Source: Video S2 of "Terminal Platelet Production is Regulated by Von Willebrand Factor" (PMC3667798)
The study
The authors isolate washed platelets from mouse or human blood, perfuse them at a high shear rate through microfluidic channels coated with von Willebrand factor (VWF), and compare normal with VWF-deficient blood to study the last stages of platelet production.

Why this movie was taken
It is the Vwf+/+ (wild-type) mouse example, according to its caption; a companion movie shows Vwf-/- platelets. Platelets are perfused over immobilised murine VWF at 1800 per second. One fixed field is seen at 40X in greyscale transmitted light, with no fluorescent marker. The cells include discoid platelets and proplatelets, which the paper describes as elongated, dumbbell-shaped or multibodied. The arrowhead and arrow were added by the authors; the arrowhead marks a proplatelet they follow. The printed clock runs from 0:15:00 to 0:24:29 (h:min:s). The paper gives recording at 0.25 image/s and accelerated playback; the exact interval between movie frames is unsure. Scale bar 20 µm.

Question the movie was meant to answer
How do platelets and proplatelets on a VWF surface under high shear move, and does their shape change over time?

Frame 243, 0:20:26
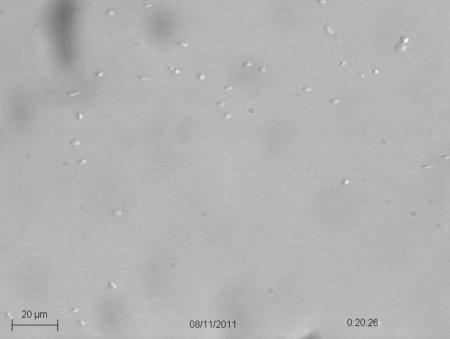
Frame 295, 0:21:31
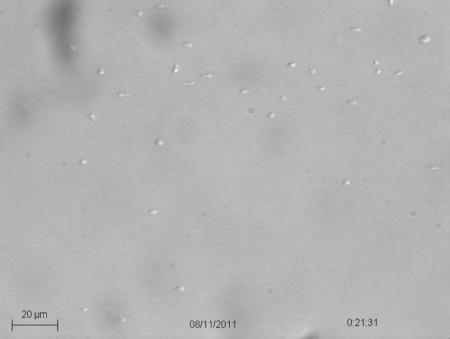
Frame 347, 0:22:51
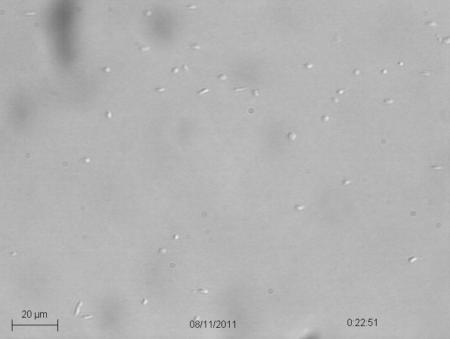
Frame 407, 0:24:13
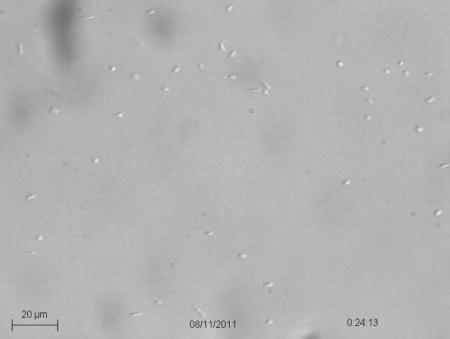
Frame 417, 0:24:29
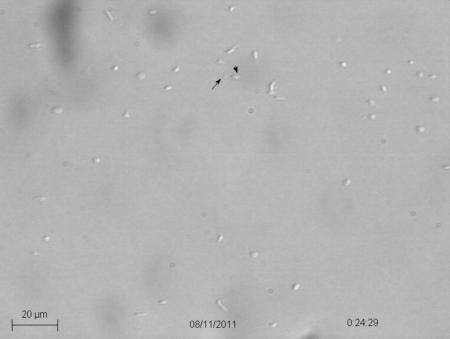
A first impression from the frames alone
Unmarked pair separates slowly and steadily for about 90 s, then jumps apart. The notes do not describe this event. At 0:21:54 the two bodies form one two-lobed outline, with centres about 2 µm apart. The rear body then stays fixed to within about 1 µm while the smaller one moves downstream. Rough spacings from the contact sheets are 4 µm at 0:22:29, 5 at 0:22:51, 8 at 0:23:25, 10 at 0:24:03 and 11 at 0:24:13, then nearly 20 at 0:24:29 if the same body is followed. Most cells here move by pauses and jumps, so a slow advance of about 0.07 µm/s followed by a jump is unusual. A thin membrane tether paid out under drag and then released could do this, as could a small piece leaving a proplatelet. In other work, platelets on VWF pull membrane tethers. No strand is resolved, and two neighbours with frequent small slips remain possible, especially as this group has exchanged members before.

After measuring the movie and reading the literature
One platelet simply creeps past another
A small platelet that seemed to be pulling away from a larger one had lain just upstream of it for about three minutes, then crept past it and drifted on, at a pace and steadiness ordinary for single platelets in this movie.

The first reader saw a small body slowly leave a fixed bright one, then jump, and suggested a tether or a budding piece. I tracked both in every distinct frame. This is one pair in one movie.

What cannot be tested comes first: the movie has no membrane label, so a thread far below optical resolution cannot be excluded. Injected lines show that my strand test finds 2 grey levels clearly, 1 marginally and 0.5 not at all.

The separation is there. From frame 310 to 407 the centres go from 2.5 to 11.0 µm apart while the bright body stays within about 0.8 µm; the small body then jumps and ends near 19 µm. The field does not drift, and the frozen annotation frames were removed.

The start was misread. From about frame 150 the small body lay upstream of the bright one, 2-3.5 µm away. It began to creep near frame 276, drew level near 290-296 and came out downstream at 302-310. This meets one of the finding's own refuting conditions. A faint body is near this place already at frames 50-102, though a large cell hides it at 104-147.

The steadiness is not special. Among 26 control windows from 17 other tracks, 13 fit a straight line with R2 of 0.95 or more, and 6 are at least as straight as this body (0.974). All 6 are cells with no near neighbour, so no link is needed to move like this. Four other bodies were seen to leave or pass the same bright cell, and similar passing occurs in the Vwf-/- movie.

Some measurements favour a link: the long closeness, the arc around the bright body and correlated steps at frames 310-345 (r 0.73). But 13 of 27 distant cells also reach r of 0.36 or more with the bright body in that interval, and 4 reach 0.74, so shared image jitter is the likely cause. After 345 there is no correlation, no recoil at the jump and no slowing with distance.

The authors do not mention this pair; their text covers reversible translocation in general, and none of the seven figures plots motion. Stop/start translocation on VWF is established (PMC5527092). I infer, at about 88%, that one slowly moving platelet or fragment passed a nearly stationary one. What makes it creep slowly was not tested. It is an ordinary event.

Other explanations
1. Membrane tether or thread paid out, then released (about 5%). For: long closeness, arc round the bright body, step correlation at 310-345, final jump. Against: creep begins upstream, speed does not fall with distance, no recoil, no correlation after 345, no clear strand. Strand test: the mean gap profile of 26 frames (372-397) has on-axis mean 0.13 and off-axis sd 0.14 grey levels. Injected lines show the limit: 2 grey levels is clear (z -10.8), 1 is marginal (-4.6), 0.5 is not found; the untouched data already give a minimum at z -3.2 at one offset, so the null is not clean. A visible proplatelet tail gives -4 to -8 in single frames. A tether far below optical resolution is not excluded; it needs a membrane dye.
2. A small piece leaving a proplatelet (about 5%). For: small, dim; the authors describe such releases in other cells. Against: two bodies by about frame 150. A faint body already sits near this place at frames 50-102 and seems to come from upstream at 26-50; its continuity through 104-147, when a large bright cell covers it, is inferred. Release from that large cell cannot be ruled out, but it predates the reported event.
3. Identity swap (about 2% for the slow phase): one continuous body at 298-408; real risk only at 410-411.
4. Drift, focus or playback artefact: excluded for the slow phase. Frame-to-frame jitter exists but cannot make a 9 µm separation.

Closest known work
PMC3667798 (source, opened): same movie; states reversible translocation of platelets and proplatelets on VWF. Differs in not describing this pair and in claiming release for other cells.
PMC5527092 (opened at search words): nearest independent paper. Describes stop/start translocation as GPIb-VWF bonds form and break, tracked at 1500 per second in human whole blood. Same kind of motion; differs in speed (2.3-4.5 µm/s against 0.04-0.08 here), blood and species, and does not treat cells passing each other.
Platelet membrane tethers on VWF are recalled from memory; searches gave no open paper showing them, so this is a lead only.
What is left as new: nothing of substance, only a description of one passing event.

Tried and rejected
Strand between the bodies: none clear, detection limit about 1-2 grey levels. The -3.4 dip at mid-gap in 340-365 is taken as the small body's dark relief edge, since it goes when the gap widens. Unusual steadiness: rejected against 26 windows, after removing the small body's own track from the first set of 27. Recoil: none. Slowing with distance: the opposite. Mechanical coupling: a positive correlation at 310-345, then found in many distant cells. The pair search breaks tracks (it began this event at 308) and gave one unconfirmed candidate of 7 in S2.

